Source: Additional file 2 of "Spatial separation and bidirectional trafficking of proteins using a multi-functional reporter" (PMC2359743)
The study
The authors fuse the HaloTag reporter, which binds synthetic ligands covalently, to the extracellular part of a truncated human β1 integrin (β1Int-HaloTag). They use different ligands to study this membrane protein in cultured cells.

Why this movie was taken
It is the live time-lapse of cells labelled in two colours. U2OS cells stably expressing β1Int-HaloTag were labelled first with cell-impermeable HaloTag Alexa Fluor 488 ligand (green, intended for protein exposed at the surface at labelling), then with cell-permeable HaloTag TMR ligand (red, intended for the remaining, internal protein). Each colour stays on the protein it first bound. Confocal microscope, 37°C. Four panels, layout judged from the frames: green top left, red top right, green and red merged bottom right, the merge over a transmitted-light image bottom left. Imaging began right after labelling and rinsing, stated as every 20 min for 17 h; the file has only 33 frames, fewer than that implies, so the interval between frames is unsure. No clock or scale bar is visible in the frames supplied.

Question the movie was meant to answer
Where in the cells is each labelled pool over the hours after labelling, and does its location change?

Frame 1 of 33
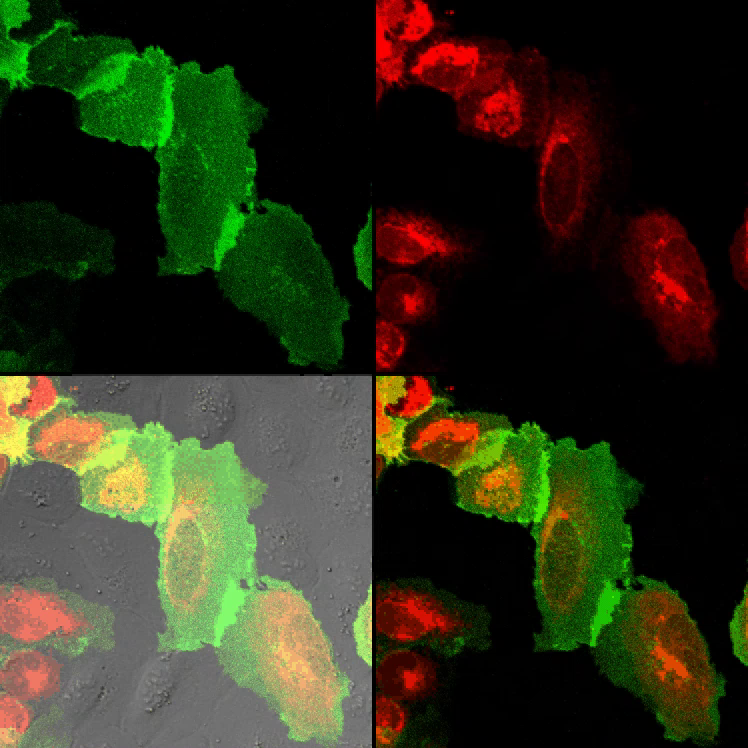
These U2OS cells carry a HaloTag-β1 integrin fusion that is made in the ER, passes through the Golgi and is inserted in the plasma membrane with its tag facing outside. Native β1 integrin, known from other work, links matrix to the cytoskeleton and cycles through endosomes; whether this truncated version still adheres or recycles normally is not shown here. Because each ligand bonds covalently, the experiment is a two-colour pulse-chase: Alexa 488 follows the protein already at the surface, and TMR follows the protein then inside.

At the start the two pools are largely separate. Alexa 488 coats the spread cells out to their ruffled margins and is strongest where neighbours meet, probably because two membranes overlap or stand upright there. TMR rings the nuclei, fills the surrounding cytoplasm and concentrates in a compact patch beside several nuclei, as expected for nuclear envelope, ER and Golgi holding newly made protein, though no organelle marker confirms this. The cell margins have little TMR, so the first ligand probably occupied most surface sites.

Expression and delivery vary: some cells have abundant internal protein but little at the surface, and transmitted light reveals neighbours with no detectable label. The coming hours should show whether TMR-labelled protein moves outward and Alexa-labelled protein inward.

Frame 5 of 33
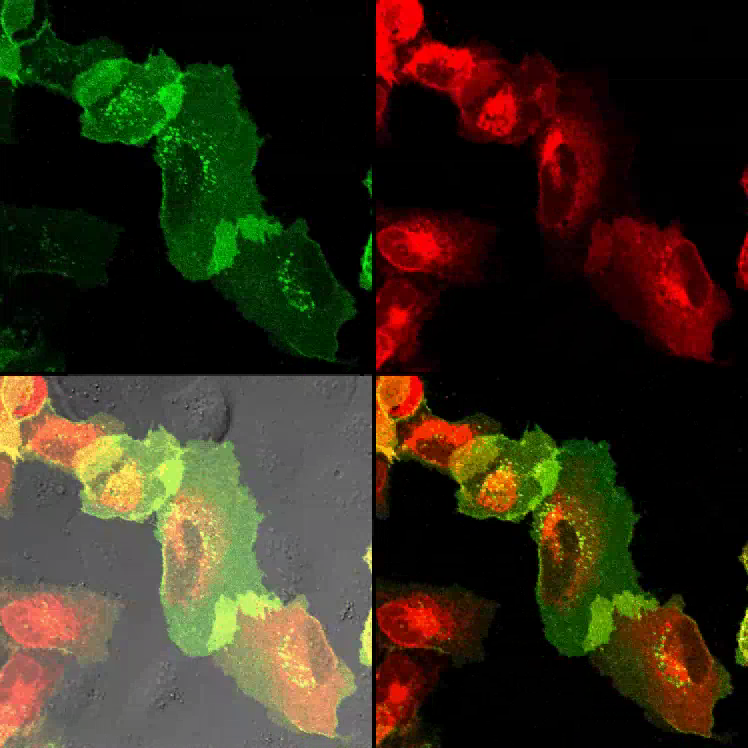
Both pools are now moving, in opposite directions. Cells are internalising some of the surface integrin: scattered Alexa 488 spots appear first, then become bright clusters around the nuclei in several cells, while the membrane sheet stays labelled. The spots are probably endosomes carried inward along microtubules, perhaps maturing toward lysosomes; without markers, recycling and degradation cannot be told apart. The nuclei also look darker, so a focal shift may help reveal spots, but their gradual build-up in separate cells favours endocytosis.

Meanwhile, TMR-labelled integrin is reaching the plasma membrane. It spreads through the lowest cell of the chain toward its edges as the compact juxtanuclear patch becomes less distinct, consistent with Golgi export. Most tellingly, TMR now outlines the zones where neighbours overlap, as Alexa 488 does. These zones have widened into lamella-shaped flaps, supporting stacked membranes as the reason for their brightness. Much TMR remains perinuclear, so delivery is incomplete, and some Alexa spots lie within this region without proving a shared compartment.

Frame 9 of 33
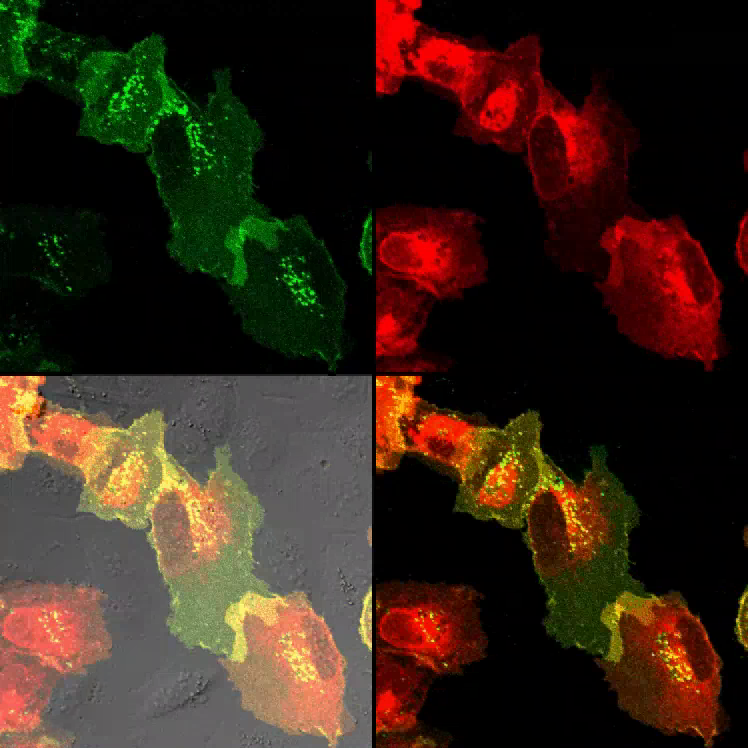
The cells are replacing their labelled surface integrin: the Alexa 488 pool keeps moving inward while the TMR pool takes its place. Alexa 488 spots have grown larger and brighter and packed together beside the nuclei as the membrane sheet dims, even in the weakly surface-labelled neighbour. Small endosomes have probably fused and converged near the microtubule-organising centre, though bleaching could add to the surface loss. In the middle cell, spots and TMR-rich cytoplasm now gather on the same side of the nucleus, probably as its centrosome and Golgi shift.

TMR now reaches most margins and the remaining cell overlaps, where it mixes with Alexa 488. The middle cell lags, with only faint TMR at its far end and a clear nuclear rim, so some protein probably remains in the ER; leftover TMR ligand tagging new protein is another possibility.

The overlaps shrink as lamellae retract, and an unlabelled neighbour rounds up, divides and flattens out of view, evidence that cells here tolerate imaging.

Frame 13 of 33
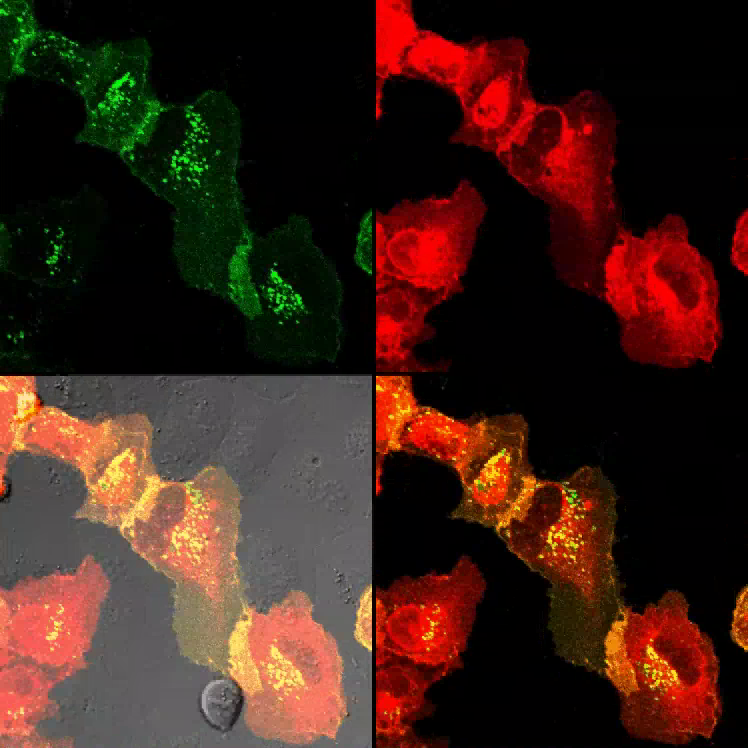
The cells are completing the exchange at their surface, with TMR-labelled integrin now making up a growing share of the membrane. The remaining overlap beside the lowest cell shifts toward a TMR-rich mix, and TMR lines the broad contact between the upper and middle cells. The middle cell still lags: its far end has gained some TMR as its Alexa 488 faded, but most TMR stays near the nucleus.

The chain's total TMR signal has also about doubled since the start without the cells covering more area, so export of a fixed internal pool is probably not the whole story. Leftover ligand may be tagging newly made integrin, although a focal plane passing through more of the cell interior could contribute.

Internalised Alexa 488 remains in large spots, packed more tightly beside the nuclei of the lowest cell and the weakly labelled neighbour. This persistence fits late endosomes or lysosomes, though recycling is not excluded. TMR is only slightly brighter at these spots than just around them, so their mixed appearance comes mostly from lying within TMR-rich cytoplasm, as expected if the newer surface protein has had little time to be internalised.

The middle cell narrows as its nucleus moves toward the upper contact, so the layer remains motile. Another unlabelled neighbour abruptly rounds up, probably entering mitosis, although detachment would look similar.

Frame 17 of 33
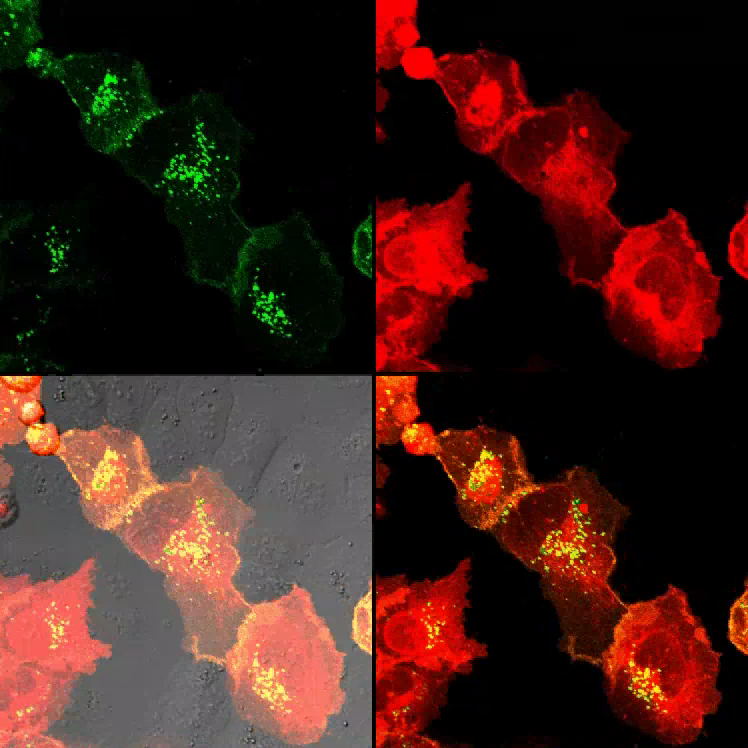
The last lagging membrane is catching up. The middle cell's far end now carries clear TMR, including a bright rim along its edge, while its diffuse Alexa 488 has faded, so newer integrin has probably reached this distant surface. The broad overlap with the lowest cell shrinks to a narrow band as the lamellae slide apart, taking away most of its double-membrane signal. Between the upper and middle cells the Alexa 488 sheet also thins, leaving discrete spots along the contact, perhaps endosomes forming there.

Most internalised Alexa 488 stays in large juxtanuclear spots with no obvious return to the margins, and TMR still forms few matching spots. This favours a retained late-endosomal or lysosomal pool, though slow recycling could go unseen.

The rounded unlabelled neighbour splits into two and flattens, confirming mitosis, and another beside the middle cell rounds, blebs and flattens. A labelled cell above the chain pulls in its spread body over several frames until it is a single TMR-bright ball, next to another labelled cell that had already rounded. Its slow retraction without splitting points to detachment or death, although a later division is not excluded.

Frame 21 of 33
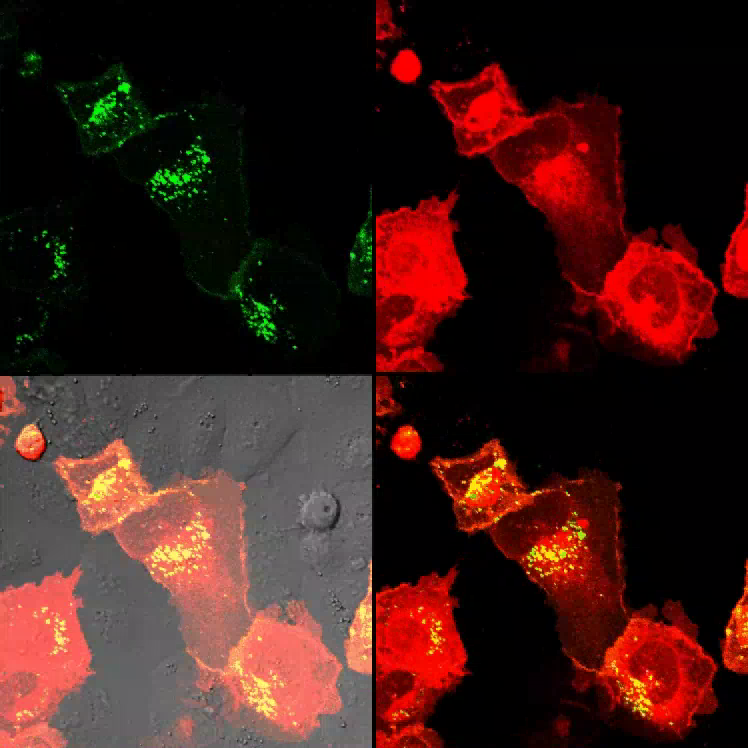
The cells now build their moving edges largely from TMR-labelled integrin. The lowest cell pushes out new lamellae whose TMR signal is clear but whose Alexa 488 is barely detectable, and the middle cell fills in its concave flank to form a long, TMR-lined edge. These new margins are probably supplied by exported protein and by membrane already rich in it. The diffuse Alexa 488 sheet fades further, partly perhaps by bleaching.

Below the chain, a neighbour that carried no detectable label begins to show a faint juxtanuclear TMR patch and then part of a nuclear rim, without Alexa 488. It lies where the daughters of the earlier dividing cell flattened. This looks like integrin newly made and tagged by leftover TMR ligand, although a weak older label coming into focus is possible.

Internalised Alexa 488 stays inside but is repositioned: the middle cell's scattered spots gather into a band beside the nucleus, while the lowest cell's spots stretch toward its neighbour, probably carried by microtubule motors as the cells change shape.

The upper cell retracts into a four-cornered shape where an unlabelled neighbour rounds up and divides against its outer edge, leaving labelled specks that may be membrane torn from its adhesions. A second unlabelled neighbour, to the right of the middle cell, rounds up and is splitting by the end. The TMR-bright rounded cell separates from the upper cell and does not respread, favouring detachment or death over division.

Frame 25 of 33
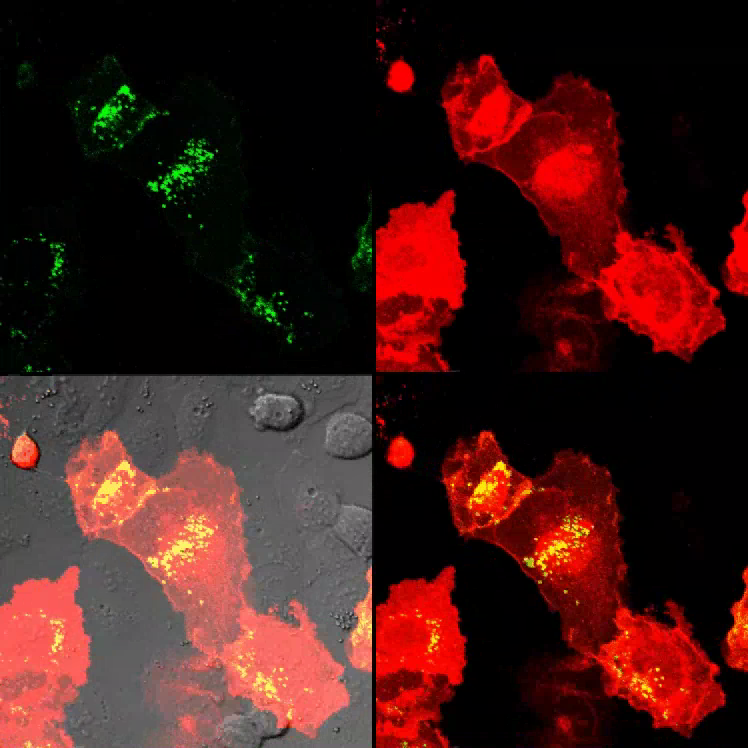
The cells now extend with membrane that carries mainly TMR-labelled integrin. The middle cell pushes a broad lamella past the upper contact, and the upper cell stops retracting and respreads its outer end. Both protrusions contain TMR but almost no Alexa 488, consistent with export supplying the surface, though lateral flow of older TMR-rich membrane would look the same. The line of Alexa 488 where the middle and lowest cells meet fades nearly away while TMR remains, so this contact too has largely changed over.

Internalised Alexa 488 stays in spots beside the nuclei. The middle cell packs them into a tighter oblique band alongside its TMR-rich perinuclear region, probably near its centrosome and Golgi, while the lowest cell strings its cluster out as it elongates. A brief, sudden dimming of the spots partly recovers, so a focus change hides some of them.

The TMR-tagged integrin below the chain keeps building up and now outlines two nuclei with a bright patch beside one, still without evident Alexa 488. These two cells are probably the daughters of the neighbour that divided there earlier, now making integrin that leftover ligand can tag. Several unlabelled neighbours round up for mitosis and one beside the lowest cell is dividing, while the TMR-bright rounded cell still does not respread.

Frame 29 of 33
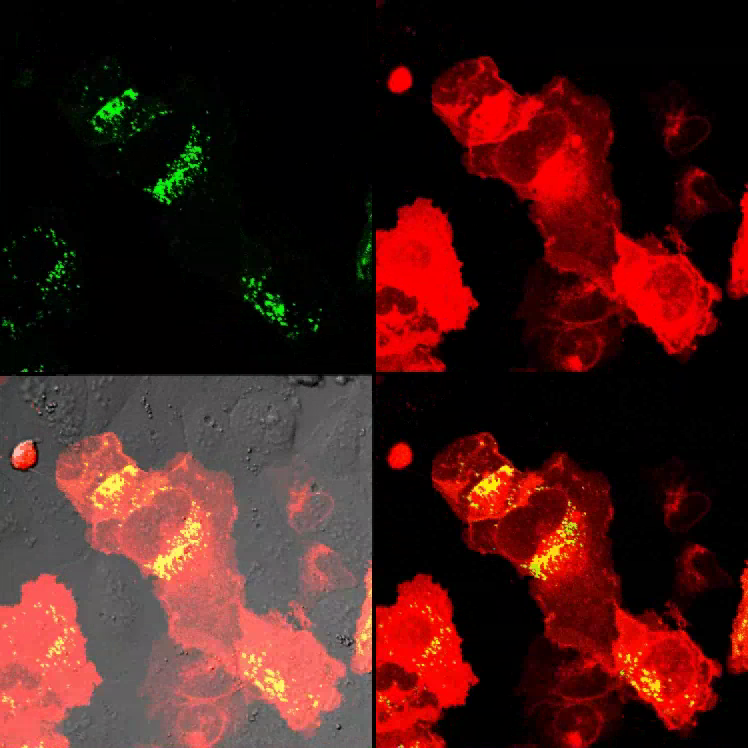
More neighbours that seemed unlabelled are now accumulating TMR-tagged integrin. Two cells to the right of the chain progressively gain juxtanuclear patches and nuclear rims, without evident Alexa 488. They are probably the daughters of the neighbour that divided there several frames earlier: one carries the same dark granule, and before this interval these flat cells were almost free of TMR. ER- and Golgi-like locations and a steady rise from nearly nothing fit newly made integrin caught by leftover TMR ligand better than weak older label moving into focus. TMR therefore cannot safely be read as only protein that was internal at the start, and these neighbours are not simply non-expressers. The pair below the chain brightens in the same way and gains clearer nuclear rims.

In the middle cell, TMR condenses beside the now clearly outlined nucleus, and the Alexa 488 band packs into the same region, probably around the centrosome. The lowest cell also regroups its spots beside its nucleus; neither cell visibly returns them to the margin. The middle cell's taut, concave flank gives way to a TMR-bearing lamella beside the upper cell, so motility continues with little Alexa 488 at the edge.

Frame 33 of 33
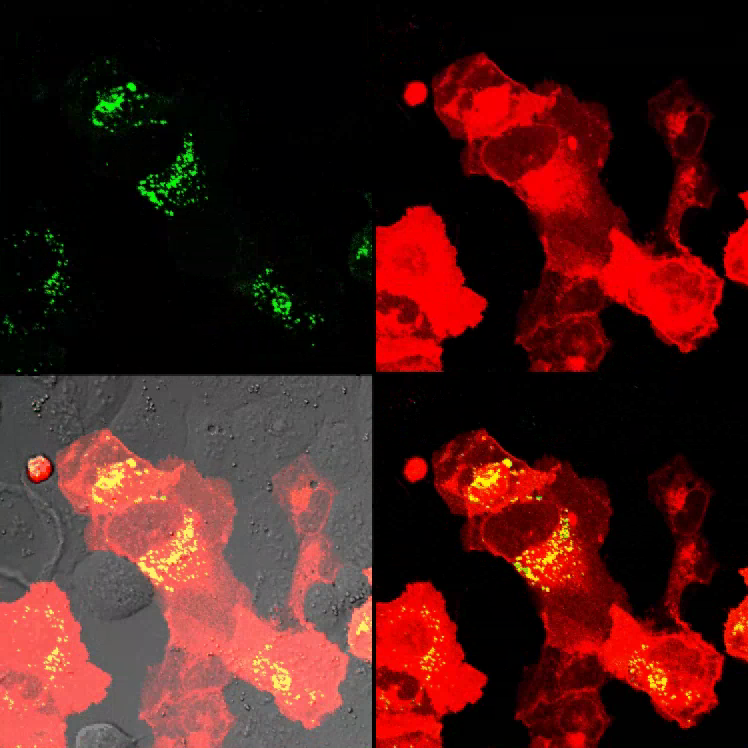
The late-labelled neighbours now seem to be exporting their TMR-tagged integrin. The two cells beside the chain gain signal beyond their juxtanuclear patches, filling their cytoplasm and outlining their edges, and the nearer one stretches a thin TMR-lined process to the lowest cell. The pair below the chain gains a bright mutual border and clearer margins. Nuclear rim and patch first, edges later, is the order expected for ER-to-Golgi-to-surface traffic, and it strengthens the case for leftover ligand tagging new protein, though spreading into focus may contribute.

In the chain, internalised Alexa 488 is rearranged but retained: the upper cell's band bunches up, the middle cell's loosens and curves around its turning nucleus, and the lowest cell's gathers into a tight cluster. None visibly returns to the margins. By the end the chain shows only about a sixth of its starting Alexa 488 signal, and nearly all of that sits in perinuclear spots, probably late endosomes or lysosomes, while TMR occupies both interior and surface. The sheet faded far more than the spots gained, so much of the original surface label is no longer seen. Bleaching, degradation or position outside the focal plane could account for the loss, and the movie cannot show how much Alexa-labelled integrin was recycled.

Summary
U2OS cells make the β1 integrin fusion in the ER, export it through the Golgi and internalise it from the surface. The last frame repeats the one before, leaving 32 distinct images: about 33 min per step if they span the stated 17 h, or about 10 h in all at 20 min. The times below assume 17 h.

At frame 1, Alexa 488 coated the surface and its overlaps, while TMR marked nuclear rims and juxtanuclear, Golgi-like patches. By frame 5 (about 2 h), Alexa 488 was entering endosome-like spots and TMR was reaching margins. By frame 9 (4 h), the spots had packed beside nuclei. By frame 17 (9 h), TMR lined even the lagging middle cell's far edge. From frames 21 to 25 (11 to 13 h), new lamellae carried TMR with little Alexa 488. By the end, the chain showed about a sixth of its starting Alexa 488 signal, nearly all of it in perinuclear spots, while its TMR signal had risen at least 2.5-fold and occupied both interior and surface. Meanwhile the cells crawled and unlabelled neighbours divided; one labelled cell rounded up and did not respread.

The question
The two pools start apart and both relocate. Surface-labelled integrin moves inward into persistent perinuclear spots (frames 1, 5, 9 and 17) and does not visibly return to the margins. TMR-labelled integrin spreads from perinuclear regions to margins and contacts (frames 5 to 17) and appears in later lamellae (21 to 33).

The movie answers location clearly for the Alexa 488 that stays visible, but only partly for TMR. TMR in the chain doubles by frame 13 without the cells covering more area, and neighbours gain it later, so some of it probably marks newly made protein; focus may add to the rise, and near-saturated display hides internal detail. Without organelle markers, the compartments remain inferred. Bleaching and focus changes prevent measuring rates, recycling or degradation. A full-length HaloTag-β1 in fibroblasts still had Alexa 488 in focal adhesions at 16 h [PMC5603536], so the loss from the surface here may not hold for native integrin.

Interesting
1. Two pairs of neighbours lacking evident label gained TMR, below the chain from about frame 19 and beside it from frames 25 to 26, in rims and patches first and at edges later. Each pair is probably the daughters of a cell that divided four to six frames earlier, at frames 14 and 21; some other divided neighbours stayed dark. HaloTag ligands can remain in cells after several washes [PMC7255903], so retained ligand may tag new synthesis, perhaps as expression switches on after mitosis. I am fairly confident of the new labelling and unsure of the link to division. A blocking non-fluorescent ligand after TMR should abolish it, cycloheximide should prevent it, and following more divisions would test the link.

2. Alexa 488 spots keep about four-fifths of their signal from frame 17 to the end while the diffuse sheet falls about fourfold, so uniform bleaching cannot explain both. TMR is at most slightly enriched at these spots. HaloTag resists lysosomal proteases once it has bound ligand [PMC9385206], so the spots may hold tag left after the integrin was degraded rather than stored receptor. LAMP1 and Rab11 markers, gel analysis of labelled protein and swapped ligands would test this.

3. Alexa 488 at the overlaps fades in step with the exposed sheet until about frame 11, staying about 2.5 to 3.5 times brighter, much as stacked membranes would. Later the ratio climbs, past 4 by frame 17, before the line fades nearly away by frame 25. Slower endocytosis at contacts is possible, but edge-on membrane, nearby spots and the very dim sheet could give the same result; confidence is low. Photobleaching recovery and ratios to a neutral membrane dye, at contacts and free edges, would distinguish these.

